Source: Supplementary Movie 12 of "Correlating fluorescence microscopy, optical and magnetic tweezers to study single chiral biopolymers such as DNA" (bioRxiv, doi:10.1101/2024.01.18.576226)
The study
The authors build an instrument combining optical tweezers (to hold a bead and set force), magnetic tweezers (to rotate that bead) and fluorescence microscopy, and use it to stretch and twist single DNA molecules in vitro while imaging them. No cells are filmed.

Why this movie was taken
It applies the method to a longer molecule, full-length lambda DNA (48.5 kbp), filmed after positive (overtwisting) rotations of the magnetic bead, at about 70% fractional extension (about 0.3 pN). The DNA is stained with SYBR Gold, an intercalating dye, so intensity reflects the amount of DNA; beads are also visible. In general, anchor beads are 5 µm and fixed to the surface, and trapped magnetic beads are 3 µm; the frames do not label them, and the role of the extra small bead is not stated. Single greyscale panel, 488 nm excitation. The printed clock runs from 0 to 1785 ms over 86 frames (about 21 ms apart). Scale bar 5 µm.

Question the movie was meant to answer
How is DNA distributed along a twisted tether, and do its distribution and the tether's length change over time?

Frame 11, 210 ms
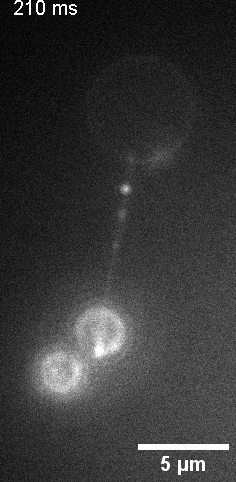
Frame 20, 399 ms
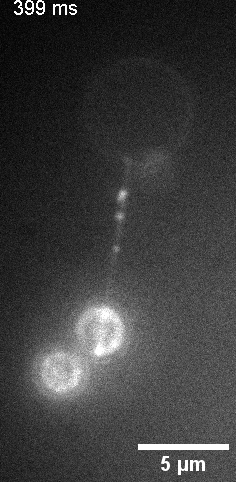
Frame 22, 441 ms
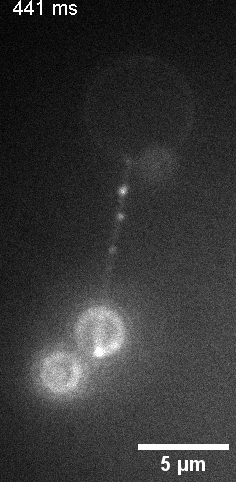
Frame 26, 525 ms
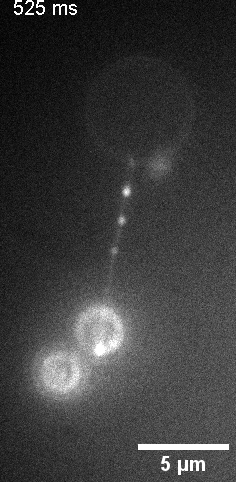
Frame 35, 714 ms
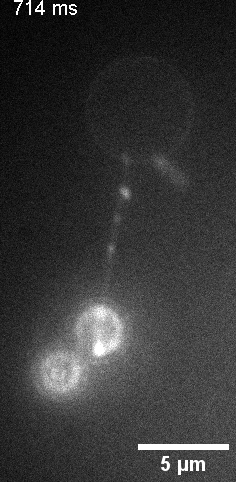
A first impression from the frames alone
A streak of SYBR Gold signal crosses the trapped bead and disappears with the far-pole patch when the nick is marked. In several close-ups (about 189-252, 357-399, 504 and 609 ms) a narrow streak runs across the bead from the tether-facing side to the far-pole patch. At 861 ms the streak is absent and the patch is much dimmer; neither recovers. The tether may therefore not end where it meets the bead. It may lie over the bead and attach at the far pole, or a second stained molecule may lie there. If it is the tether, a wrapped segment that peeled off or slipped could feed DNA into the span. The projected bead width is nearly 3 µm, and the strand on that side lengthens by nearly 2 µm by 903 ms while all foci shift toward the anchor. That would be an alternative to a nick in the free strand, or a companion event to it. The patch is also brighter than the tether foci, although it sits on bead glow, so it could be an uncounted DNA store.

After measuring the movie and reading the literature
DNA spot on bead vanishes at marked nick
In the one filmed lambda-DNA tether (1 of 1 events), a bright patch of dye-stained signal at the far side of the magnetic bead, in line with the DNA, was almost entirely lost within one 21 ms frame at the moment the authors mark as a nick; why it was lost is untested.

The test that matters most came out against the strong version of this idea. If DNA lying on the magnetic bead had been fed into the tether, the free strand should have brightened as the bead dimmed. It held about 29,000 counts before and 28,000 after, while the bead lost at least 9,000. Strand signal swings by thousands from frame to frame, so a small transfer is possible, but it is not shown. Where the DNA ended, and where any nick lay, cannot be tested in this movie.

What is seen, in one event in one tether, is nevertheless clear. A bright patch sits at the far pole of the trapped bead in all 41 frames before the marked event. In frame 42 it drops by 6744 counts; no earlier drop exceeds 2793. It does not recover. The bead hardly moves, its shading does not turn, and the neighbouring bead shows no step. A band joins this patch to the point where the tether meets the bead and follows the tether's line within 0.2 um. The band flickers and was already missing in frame 40, perhaps through focus, so only the patch dates the event.

In the same frame the two lower foci move 13 and 10 pixels toward the anchor; the upper one's shift is within its jitter. The foci's summed brightness falls mainly from frame 45, although it is noisy and the lowest focus fades by frame 44. Patch loss therefore coincides with the start of movement and precedes most loss of foci. A nick in the free strand does not predict that loss.

Density on the bead-side strand is not reduced at one position, which argues against a second full-length molecule leaving, but nearer the bead it dips in frames 44-46 in a contaminated window. A second molecule recoiling, as the authors show elsewhere, and a nick on the bead therefore both remain open.

None of five other movies shows the patch, but only three have a usable bead and they were judged by eye. The lambda experiment was performed once.

The source figure draws the nick in the free strand and the passages read do not mention the bead signal. Loss of plectonemes on photo-nicking is known. What is left as new is the patch and its one-frame loss. My estimates: coupled to the tether in some way, 70%; a released segment of the tether itself, about one in three. Unsaturated raw data and a labelled bead-side DNA end would decide.

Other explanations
1. Second DNA or loose tail on the bead broke and recoiled along the tether, as in Movie 8 / Fig. 4f (about 25%). For: foci move to the anchor and end as a blob there; density nearest the bead dipped to 0.6 of its earlier value in frames 44-46. Against: no fall at y 259-267 in 42-54; methods give 5% double tethers; no retracting tip identified.
2. Nick on or near the bead relaxed DNA condensed at the pole, the tether staying attached (about 20%). For: mobile spot at bead entry; later loss of foci. Against: released DNA should enter the span, and no rise is measured.
3. Authors' free-strand nick with an unrelated or secondary bead change (about 12%). For: lengthening and loss of foci. Against: does not predict the instant patch loss.
4. Optical cause: focus, lensing, bead roll (about 8%). For: streak flicker correlates negatively with span (rho -0.34) and with the separate anchor patch (rho -0.44), which suggests focus; the band vanished and the span brightened by about 8k in frame 40, before the event. Against: no bead step and no third-bead step at 41->42.

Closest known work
PMC10980717 (opened, passages; published source paper): nearest. Same event, read as a free-strand nick with lengthening and plectoneme loss. Left as new: the far-pole patch and its one-frame loss.
PMC6301789 (opened, passages): stained plectoneme spots vanish on photo-induced nicking of surface-tethered 20 kb DNA. Same expected effect of a nick; no bead, so nothing about bead-surface DNA.
PMC4582843 (abstract only): detachment and nonspecific attachment as tweezers problems; no such imaging seen in the abstract.
PMC3670887 (abstract only): combined magnetic and optical tweezers on lambda DNA, different question.
Six searches in all, of which two targeted bead attachment; failure to find it is weak evidence of novelty.

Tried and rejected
Measurements against my reading: span does not rise as the bead loses signal; the streak was already absent in frame 40 and in several early frames; streak flicker tracks span and anchor signal in a way that suggests focus; focus intensities are noisy enough that 'unchanged for two frames' is weak, and the lowest focus fell by frame 44; density near the bead dipped in frames 44-46 and at y 259-267 in frames 55-59; span signal later falls from 27.7k to 10.1k (frames 44-50) as foci leave the box, so the budget never closes; rim max/median does not separate before from after (1.28 and 1.24) and reaches 1.23 in Movie 11.
Rejected or unsupported: bead rotation or drift, illumination change, repeated or spliced frames, a glow of released DNA beside the bead (107-114 throughout). Tracking of the final broken tip failed, so no recoil-speed comparison is made.

